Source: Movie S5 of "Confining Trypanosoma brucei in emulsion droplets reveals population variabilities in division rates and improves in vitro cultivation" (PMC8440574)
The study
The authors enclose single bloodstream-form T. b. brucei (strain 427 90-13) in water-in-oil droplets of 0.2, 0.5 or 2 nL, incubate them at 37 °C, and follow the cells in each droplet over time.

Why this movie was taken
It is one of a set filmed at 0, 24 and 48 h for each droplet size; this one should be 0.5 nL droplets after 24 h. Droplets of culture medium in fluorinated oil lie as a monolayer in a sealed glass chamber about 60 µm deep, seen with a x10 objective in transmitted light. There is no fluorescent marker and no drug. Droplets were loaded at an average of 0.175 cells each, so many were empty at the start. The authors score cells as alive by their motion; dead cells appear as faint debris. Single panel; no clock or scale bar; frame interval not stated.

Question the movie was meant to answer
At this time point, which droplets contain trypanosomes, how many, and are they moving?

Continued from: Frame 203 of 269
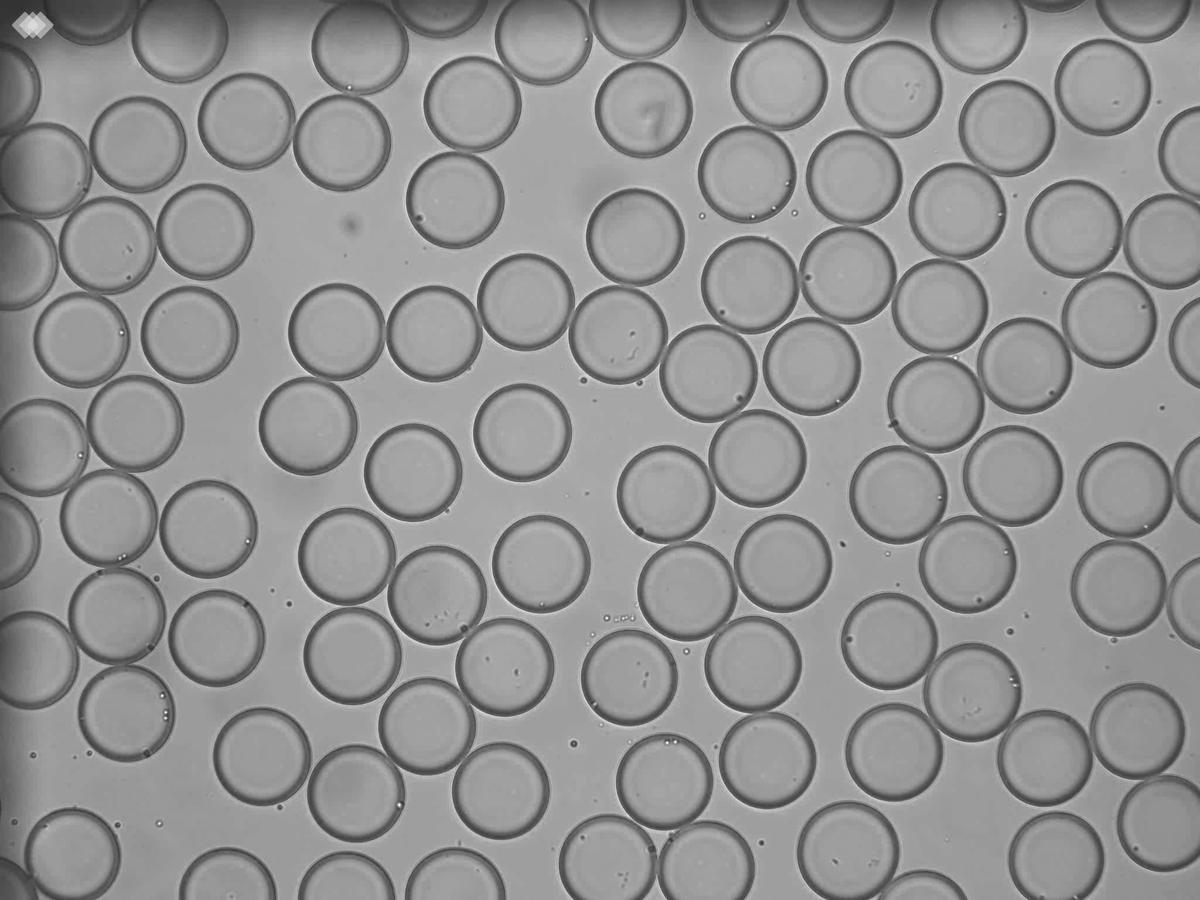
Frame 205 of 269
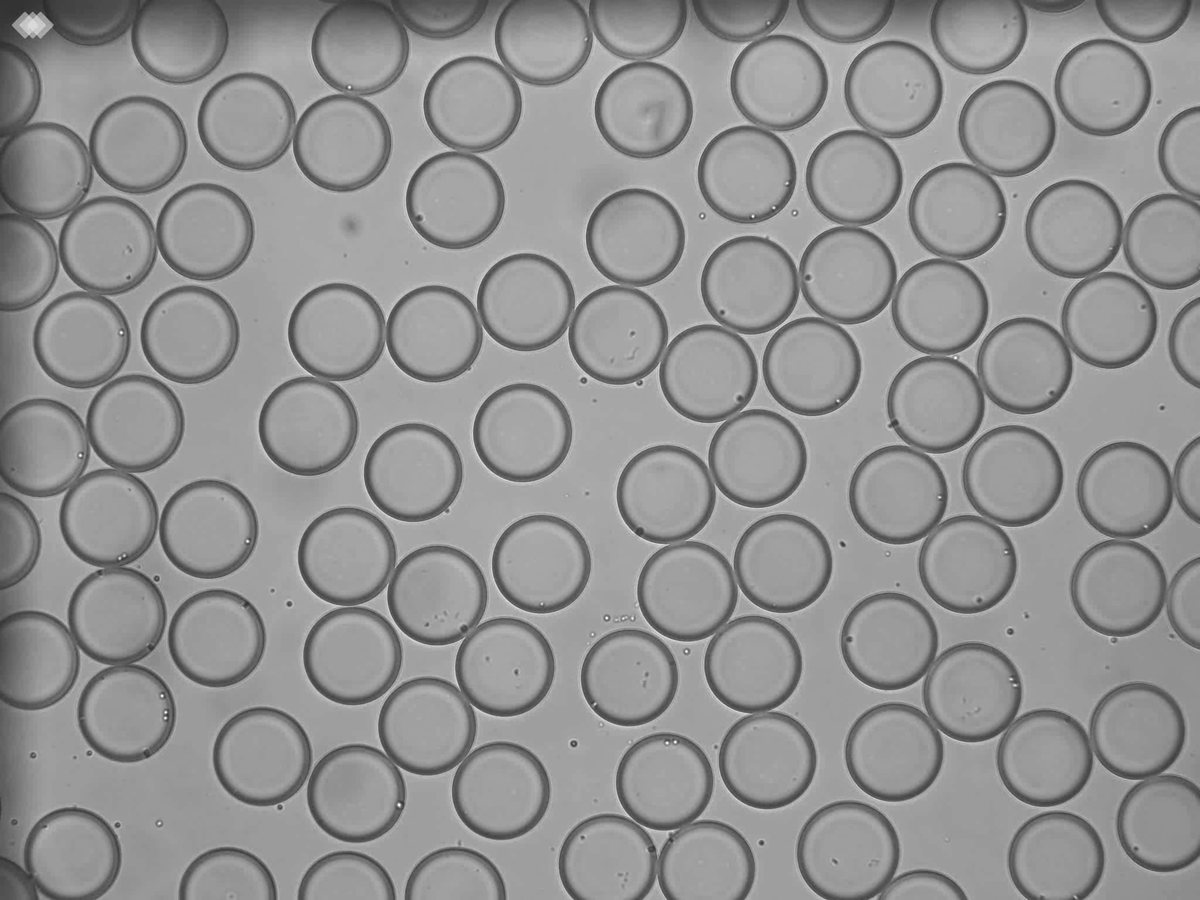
The movie advances by one new image, and the active trypanosomes shift only slightly. The short dark cell above the S-shaped body goes from a comma-like to a rounder outline, while the S-shaped body and the small body near it hold their form. A focus or brightness change should alter them all together, so this small difference favours bending or turning of that one cell. The other three active cells change little, and no cell divides, crosses its droplet or newly appears.

Beating bends a cell without necessarily carrying it forward, so bending and reversing in place, or being held at the oil interface, could keep a live trypanosome where it is. The group is mixed: one live cell lies among inert, probably dead ones that shared its medium.

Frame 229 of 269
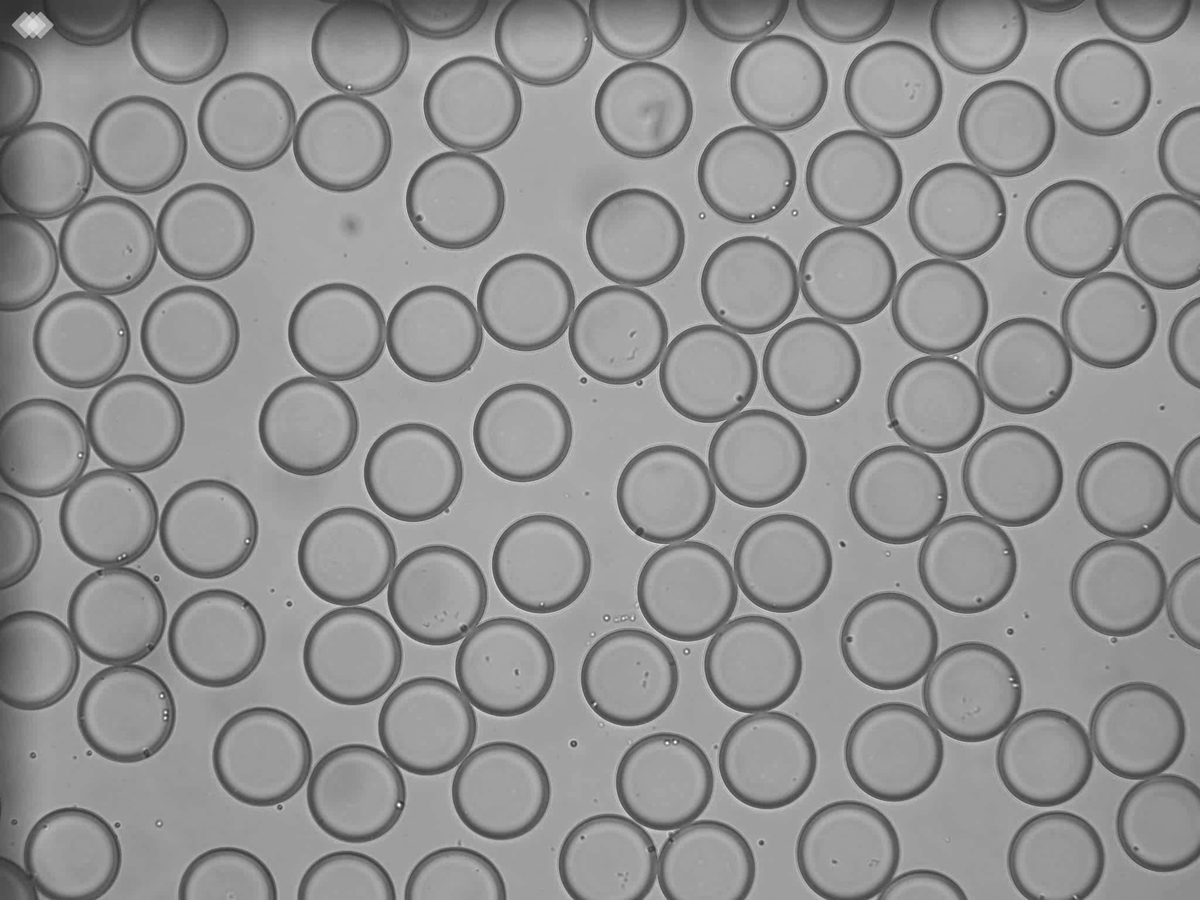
The active trypanosomes keep changing posture but do not swim, divide or multiply. The dark cell above the S-shaped body lengthens from a rounded outline into a tilted rod, the cell at the end of the neighbouring row goes from compact to curved, and the isolated cell near the field's edge turns and shortens. The S-shaped body and the other pale bodies keep their form, apart from a slight loss of contrast shared across the field as focus drifts. The changes have no steady direction, as expected of tumbling in place.

Beating would not by itself show that a lineage can still grow. In other studies, loss of an outer-arm dynein subunit kills bloodstream forms, yet point mutants of that subunit without propulsive motility remain viable in culture (PMC6002391). A cell that bends in place could therefore be dividing slowly, arrested or dying, and this short recording cannot separate those states.

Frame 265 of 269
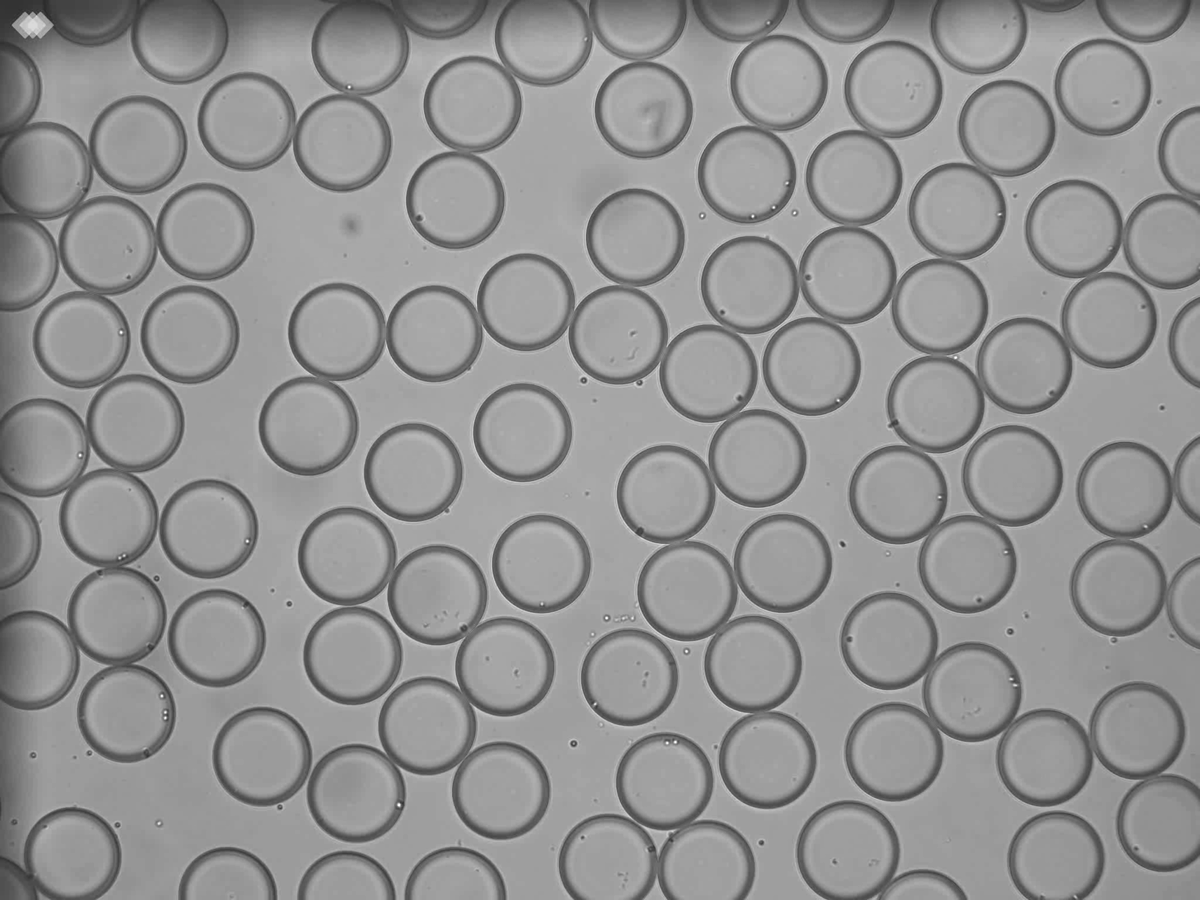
The four active trypanosomes are still moving near the end of the recording. The tilted cell above the S-shaped body bends into a comma, the cell at the end of the neighbouring row makes another large change of outline, and the isolated cell near the field's edge takes a hooked form. In the droplet adjoining the row, the dark cell becomes paler and hooked while the inert body beside it keeps its contrast. Slight defocus dims many bodies a little, but the hooked shape and the still neighbour point to the cell itself bending or tipping toward lying flat.

No parasite divides, crosses its droplet or newly appears in a seemingly empty one. The recording therefore favours a few droplets that each keep one live, in-place-beating cell among inert ones, and other occupied droplets with no moving cell at all. It does not show how many can still divide.

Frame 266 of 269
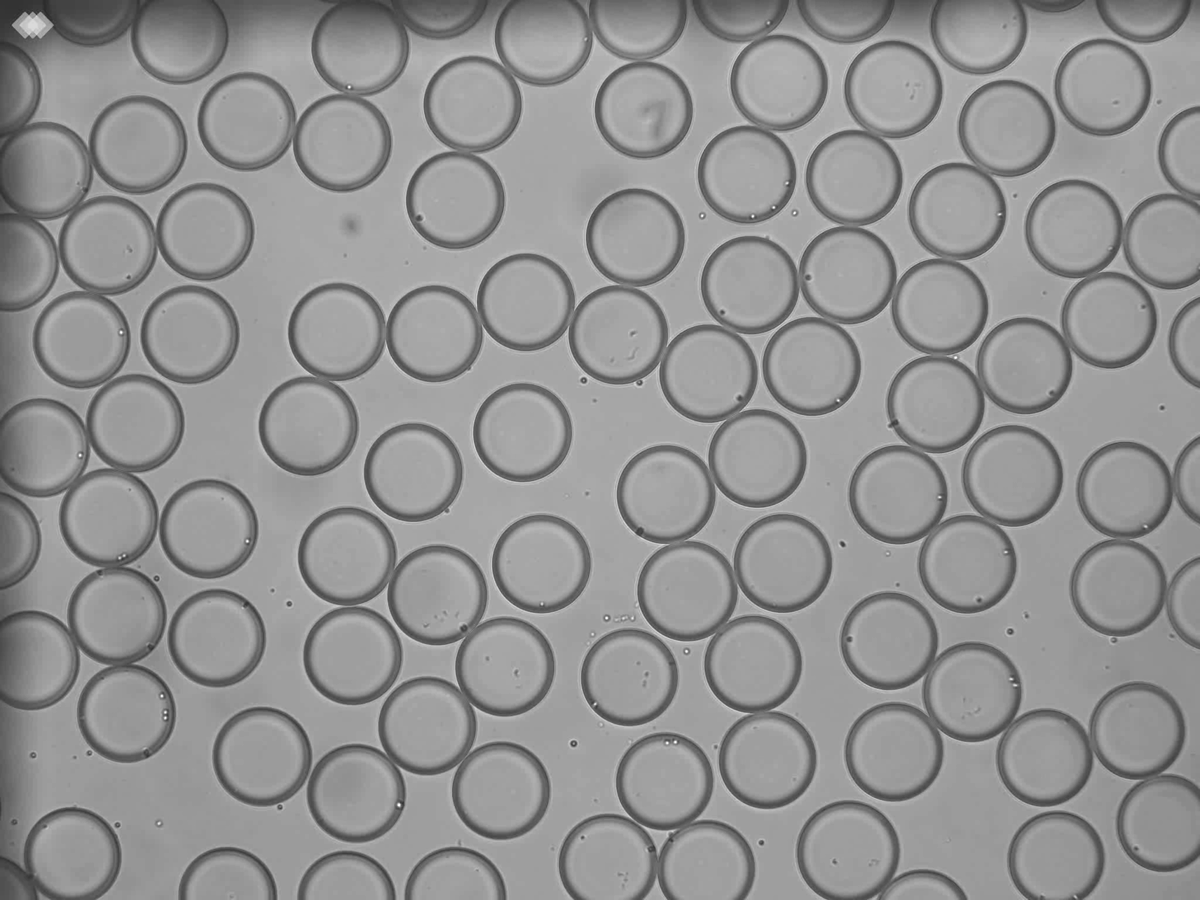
The trypanosomes did not visibly change over this single-frame step, because both frames show the same image. The comma-shaped cell above the S-shaped body, the pale hooked cell in the neighbouring group's adjoining droplet and the inert bodies all stay as they were.

This still step says nothing about whether the cells are dead. What carries the evidence is the change between successive new images earlier in the movie, in which four cells repeatedly altered posture while their neighbours did not.

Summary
Each droplet isolates any founder trypanosome and its descendants in a closed volume of medium. Living cells divide there and beat the attached flagellum, while dead ones remain because nothing clears them. At frame 1, about ten of roughly 100 droplets hold recognisable bodies, most of them in groups, and the rest appear empty.

From frame 1 to 266 four dark cells, each in a different droplet, repeatedly tilt, bend, shorten and lengthen while staying within about 2 µm of their place. The other bodies, including a pale S-shaped one as long as a whole trypanosome, keep their shape, as do rim specks. Flagellar beating in place best explains this contrast; a slow focus drift from about frame 180 dims many bodies slightly but cannot bend one and spare its neighbour. I saw no division, crossing or new cell. Each image is repeated for about twelve frames, so the movie holds only about 23 separate images; the steps 197–203 and 265–266 show no change for that reason. Elapsed time is unknown.

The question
About ten droplets contain trypanosomes or their remains, from one to about five or six bodies each. Four of these droplets contain one moving cell each: the one with the S-shaped body, the one with a row of small bodies, the droplet adjoining that row, and one near the field's edge with an isolated dark cell. In the other six no body moved detectably, so by the authors' motion criterion those lineages score as dead, with the reservation that swimmers out of focus or very feeble cells could be missed.

The time point is probably 48 h, not 24 h. The study filmed the same droplets, recognisable by their layout and by fixed specks in the oil, in two other movies: one with mostly a single motile cell per occupied droplet, and one with up to about eight. Droplets are also slightly smaller here than in either. Founding, growth and die-back is the only sensible order of the three, which makes this movie the last.

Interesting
1. Related cells in one droplet have different fates. In four droplets one cell still beats beside inert ones that shared its medium, and in six none moves. Survival may depend on cell state, timing of the last division or chance. Confidence in the difference in motion is high, in its cause low. Tracking from loading with a viability dye would show which sister survives.

2. Droplets that were crowded in the other movie now hold mostly inert bodies. Six cells in 0.5 nL equal about 12 million per mL, so lineages may have exhausted or acidified their medium. However, one droplet with only one or two cells at its peak also shows no motion, so crowding may not be the whole cause. Confidence is moderate for die-back and low for the mechanism. Comparing survival with peak cell number, and measuring glucose and pH, would test it.

3. Inert bodies mostly lie toward the same side of their droplets, while motile cells in the crowded movie are spread more widely. Dead cells may settle passively in a slightly tilted chamber. Confidence is low to moderate, as droplets are few. Rotating the chamber and taking focal stacks would test this.

